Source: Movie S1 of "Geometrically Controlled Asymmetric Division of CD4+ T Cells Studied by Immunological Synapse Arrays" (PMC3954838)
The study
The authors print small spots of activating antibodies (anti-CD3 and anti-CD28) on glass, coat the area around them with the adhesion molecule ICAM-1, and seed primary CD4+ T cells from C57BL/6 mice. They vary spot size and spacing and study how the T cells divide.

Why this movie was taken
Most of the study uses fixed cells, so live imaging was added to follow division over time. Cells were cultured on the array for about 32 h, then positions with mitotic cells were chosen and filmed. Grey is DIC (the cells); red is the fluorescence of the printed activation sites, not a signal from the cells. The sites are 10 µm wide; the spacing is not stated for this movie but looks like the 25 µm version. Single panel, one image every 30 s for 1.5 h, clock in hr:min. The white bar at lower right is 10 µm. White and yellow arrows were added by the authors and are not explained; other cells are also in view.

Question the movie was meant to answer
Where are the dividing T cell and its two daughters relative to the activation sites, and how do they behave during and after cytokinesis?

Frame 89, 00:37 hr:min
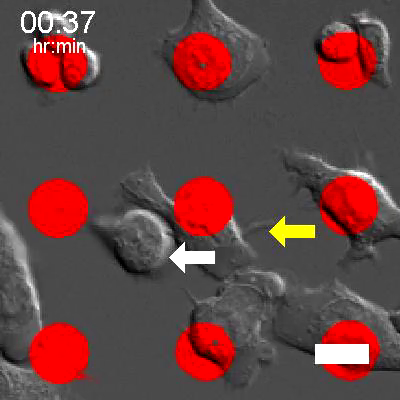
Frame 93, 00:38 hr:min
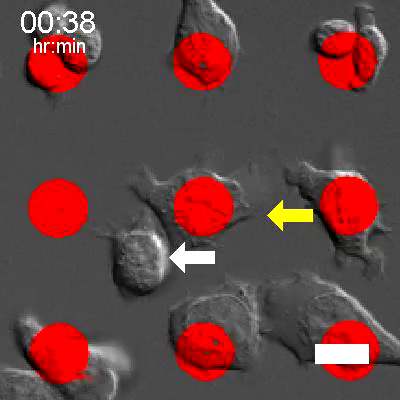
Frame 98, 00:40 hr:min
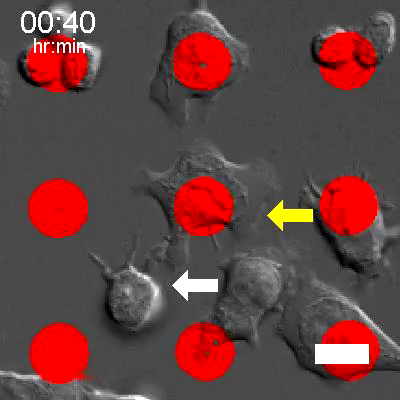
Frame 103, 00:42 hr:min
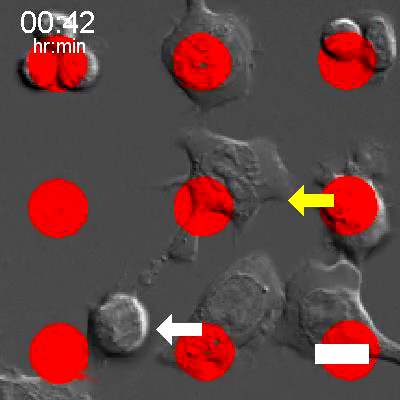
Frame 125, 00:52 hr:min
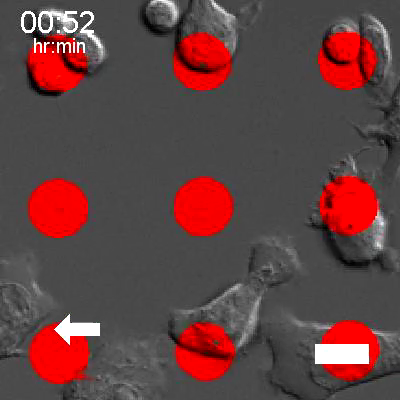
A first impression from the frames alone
The yellow-arrow daughter gives up the birth site within minutes of the link breaking. Frames: while the link persists she keeps some body or tail on the birth antibodies (00:06-00:44), despite several polarised excursions. After the break at 00:44-00:45 her tail leaves by about 00:47 and she crawls out of the area. The white-arrow daughter changes from a slow compact cell to a flattened travelling one over the same interval. Inference: the shared link, rather than the synapse alone, may hold a daughter at the division site, and severing could release both. The reverse order of cause is also possible: her departure, already under way at 00:42-00:43, may have pulled the link apart.

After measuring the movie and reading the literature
T cell starts leaving before sister link breaks
In one filmed division a T cell's tail leaves the antibody spot where it was born about two minutes after the thread to its sister breaks, but its body had moved off about three minutes earlier, and in two other filmed divisions none of the three cells on spots left for good when the thread broke.

Cause cannot be tested here: nothing was cut or blocked, and only three links are seen to part. The order of events can be tested, and it goes against the suggestion that losing the link releases the daughters.

The sequence itself is real. The thread between the sisters is unbroken at 00:44:30 and clearly parted by 00:45:30. The yellow-arrow daughter's tail, lying across the antibody spot and running into the thread, recoils and is off the spot by 00:47:30. Texture within the spot falls to its empty level.

But her body moved first. Its centre was beyond the edge of the spot by 00:42, three minutes before the break, in the one departing daughter available. The white-arrow daughter also flattened before the break, and had crawled as a flat cell while linked at about 00:29-00:35.

The yellow cell did go faster after the break, from about 2 to about 5 µm/min, by hand-read positions. That, with the recoil, could mean the thread had been dragging on her. Against it, her sister moved at about 4.5 µm/min while linked, so drag is only possible.

The other two movies give three more daughters on spots when a thread broke. None left for good. In S3 both stayed to the end. In S2 the on-site daughter began moving just before the break and swung almost off the spot within about two minutes, which resembles the reported event, but she re-spread on it. She later made further excursions without any thread and returned. The spot alone can therefore hold a cell by its tail.

The simplest account is that the yellow daughter was already leaving, her movement stretched the thread, and her tail followed once it parted. Whether her pull broke the thread is open: the sisters were as far apart at about 00:34 and it held, and the S3 thread parted with both cells in place. Maturation of the bridge is probably needed too. Migrating fibroblast daughters are known to rupture a bridge, and recoil of a cut bridge is known in HeLa cells.

The paper already classes this cell as pattern 1, both daughters leaving after cytokinesis, and shows it at 00:44 and 00:47 in Figure 5A; none of its five figures times the break. What remains is one timed example, of low interest unless many divisions are aligned or bridges are cut.

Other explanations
(a) The bridge holds daughters at the site and severing releases them (first reader). For: timing, recoil and speed-up in 1 of 1 cell; both S1 cells came back together after the f82 stretch; S2's on-site daughter swings almost off within about 2 min of its break. Against: lasting departure in 0 of 3 on-site daughters of S2 and S3; S2's daughter, now unlinked, makes further excursions (f110-113, f186, f206) and returns, so excursion and return need no bridge; S1's white daughter left the site while linked, later re-occupied it (f172-180) and left again with no visible link. As a general cause: about 5%.
(b) Brief drag on her tail only. For: recoil, 2.0 to 5.3 µm/min. Against: the linked white daughter moved at about 4.5 µm/min. About 35%; compatible with the best explanation.
(c) Coincidence of programmed scission with ordinary motility. For: n=1, cells come and go, S3 parts without departure, and bridge survived the earlier stretch. Against: immediate recoil shows the tail was attached to the link. About 35%.
(d) A neighbour from the lower site touches her at f99-102 as she starts to move. About 10%, may combine, untested.
(e) Drift, repeats or splicing: sites fixed, repeats regular; under 3%.

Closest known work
PMC3954838 (source, opened): same cell, both daughters leave after cytokinesis; no bridge timing. PMC5823655 (opened, passages): daughters migrating apart rupture their bridge; same order, but human fibroblasts lacking a midbody. PMC9730121 (review, opened, passages): daughters pull on the bridge, laser cutting gives recoil, and high tension delays abscission in HeLa; same mechanics, other cells, and the HeLa delay differs from simple rupture by pulling. Others were seen only as abstracts; none tests whether the bridge keeps T cells at a synapse. Left as new: only the timing of one T cell's departure relative to its link breaking.

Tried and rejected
Automatic masks merged the daughters with neighbours. Template tracking was pulled by the yellow arrow and disagreed forward against backward. Both were discarded; positions are hand-read. A gradient ring measure was too noisy. Disc texture in S3 is near empty level even under visible cells, so S2/S3 residence was scored by eye. The white cell's identity across its time at the frame edge rests on the authors' arrow. The earlier claim that the link slows daughters was narrowed after checking the linked white daughter.

